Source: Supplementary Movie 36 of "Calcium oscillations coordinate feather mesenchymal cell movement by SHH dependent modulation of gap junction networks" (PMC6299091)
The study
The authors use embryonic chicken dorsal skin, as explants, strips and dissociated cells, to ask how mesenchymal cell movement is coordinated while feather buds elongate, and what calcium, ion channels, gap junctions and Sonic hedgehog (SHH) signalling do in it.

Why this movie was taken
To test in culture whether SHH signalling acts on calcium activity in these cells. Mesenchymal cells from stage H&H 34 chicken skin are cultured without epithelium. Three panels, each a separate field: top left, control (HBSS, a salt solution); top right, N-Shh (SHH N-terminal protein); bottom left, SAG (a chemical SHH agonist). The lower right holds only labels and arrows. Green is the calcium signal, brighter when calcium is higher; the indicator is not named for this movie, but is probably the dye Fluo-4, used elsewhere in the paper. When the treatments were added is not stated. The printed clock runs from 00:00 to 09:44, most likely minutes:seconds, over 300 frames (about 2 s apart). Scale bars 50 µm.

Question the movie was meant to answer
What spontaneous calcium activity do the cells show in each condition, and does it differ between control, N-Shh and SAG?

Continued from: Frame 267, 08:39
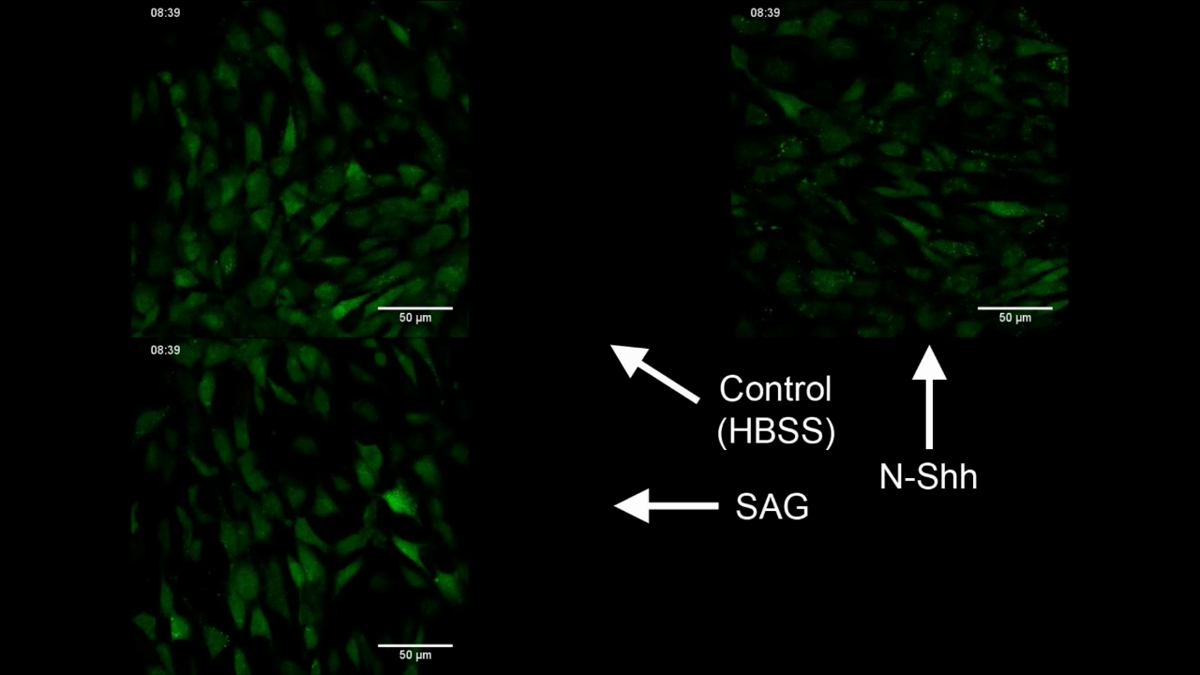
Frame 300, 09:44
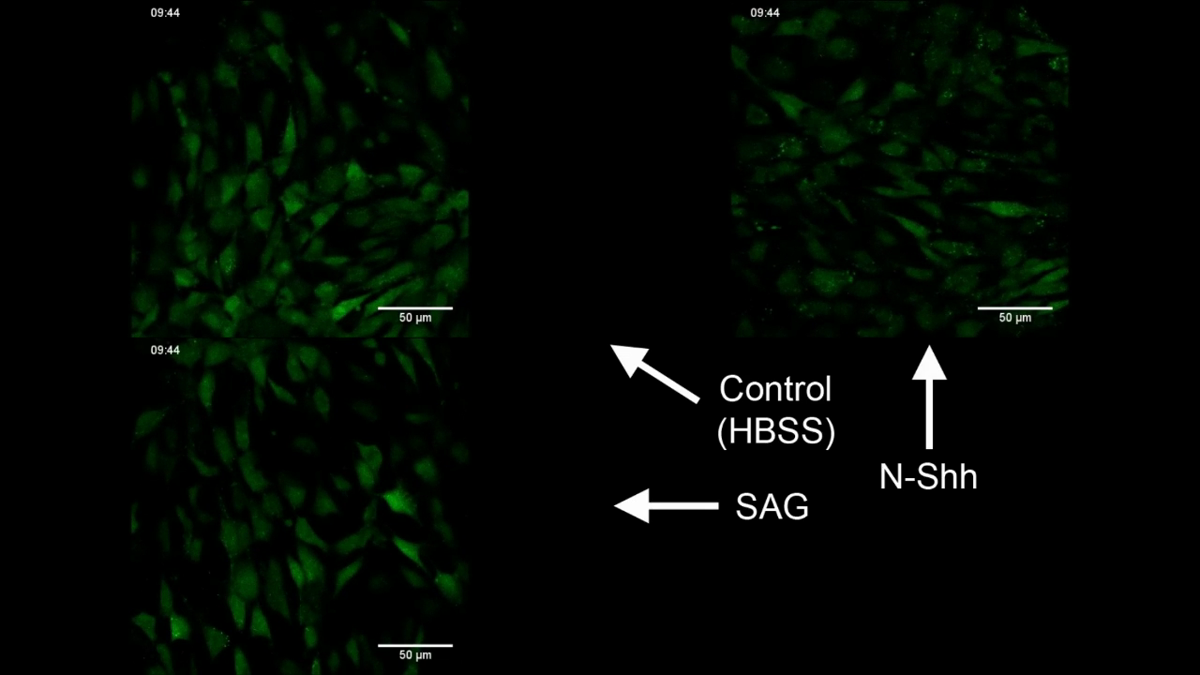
Control cells are still firing as the recording ends. A cell just below the recovering tapered cell, and probably touching it, jumps in calcium between 08:53 and 08:59, stays bright through 09:10, is two-thirds raised at 09:22 and near baseline by 09:36. That fits fast channel opening, then slower pumping. The tapered cell's long elevation came first, so a messenger could have crossed gap junctions, but the delay of more than two minutes makes independent firing at least as likely. Another control cell, near the lower edge, rises from 09:26 and is still raised at 09:44.

A dim SAG cell toward the left of its field climbs more slowly, from about 08:35 to a peak near 08:59, and mostly recovers by 09:44. In the N-Shh culture, a broad cell in the upper half, the spindle cell that fired earlier and a small neighbour all begin to brighten within the last 10 s, within about 35 µm of one another. The recording stops too soon to tell a shared trigger from chance. The bright SAG cell dims by about as much as its neighbours and so stays above them, probably because the indicator bleaches.

Clear transients are about as common per cell under N-Shh as in control and fewer under SAG, so no agonist-driven rise in activity is evident. SHH effects that need Gli-driven transcription usually take hours, whereas Smoothened can also act on calcium without transcription, as in frog spinal cord (PMC5794034). With treatment time unstated, the negative result excludes only a strong effect.

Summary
Dermal mesenchymal cells keep cytosolic calcium low with pumps. Opening plasma-membrane or ER channels raises it within seconds, and the pumps then restore it. Here most cells stay near rest for the whole 09:44, while a scattered few fire.

Without epithelium or added agonist, control cells fire transients at 01:12 (two cells in the same 2 s), 04:19 and 09:00, each rising in seconds and recovering over tens of seconds. Another control cell rises by 06:35, holds a plateau past 07:24 and is only slightly raised by 08:39. One more is still raised at 09:44.

N-Shh cells fire at about 01:04 (two cells, one of them modestly), 04:33 and 05:20 (one cell, twice), 05:45, 06:03, 06:54, 07:33, 08:00 and 08:14. Most are brief; the 05:45 elevation lasts more than a minute. SAG cells show a transient at 02:06 that takes over a minute to recover, a slower rise in a dim cell peaking near 08:59, and one cell, bright from the start, that brightens further by 02:27 and stays well above its neighbours.

No wave crosses any culture, so the firing looks mostly cell-autonomous, although indirect coupling between neighbours cannot be excluded.

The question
The movie answers partly. It shows sparse, mostly single-cell calcium activity in all three conditions. Roughly 90 control, 120 N-Shh and 80 SAG cells are in view. Clear transients number about six in control, nine or ten under N-Shh and two or three under SAG, so N-Shh is close to control once cell number is considered and SAG is, if anything, quieter. The counts are too small to establish a difference. N-Shh events often occur in dimmer cells, and that field fades by about a third over the recording, so they are easily underestimated by eye.

This argues against a strong, culture-wide response within this recording. It does not exclude a subtle change in frequency or a slow transcriptional effect, because there is one field per condition, no before-and-after comparison and an unstated treatment time.

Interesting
Brief transients and elevations lasting over a minute both occur in control and under N-Shh. The long ones may need continued entry, perhaps store-operated, beyond ER release. I am confident of the difference in duration, but the mechanism is a guess. Calcium-free medium, store-operated channel blockers and ER depletion with thapsigargin would test it.

Some cells fire close together in time: two control cells nearly 60 µm apart within 2 s at 01:12, two N-Shh cells about 30 µm apart some 15 s apart near 05:45 and 06:00, and three N-Shh cells in the last 10 s. Gap junctions or a released messenger could link them, but confidence is low because intervening cells do not visibly fire and chance is plausible. Neighbour-pair statistics, with and without a gap-junction blocker, would test this.

One SAG cell stays bright for over seven minutes after 02:27 without visibly affecting its neighbours. It could be sustained calcium entry, stress, or thickness and dye loading. A real elevation is moderately likely, because the neighbours did not rise with it, but a link to SAG is weak. A ratiometric indicator, a viability dye and a Smoothened antagonist across many fields would separate these.

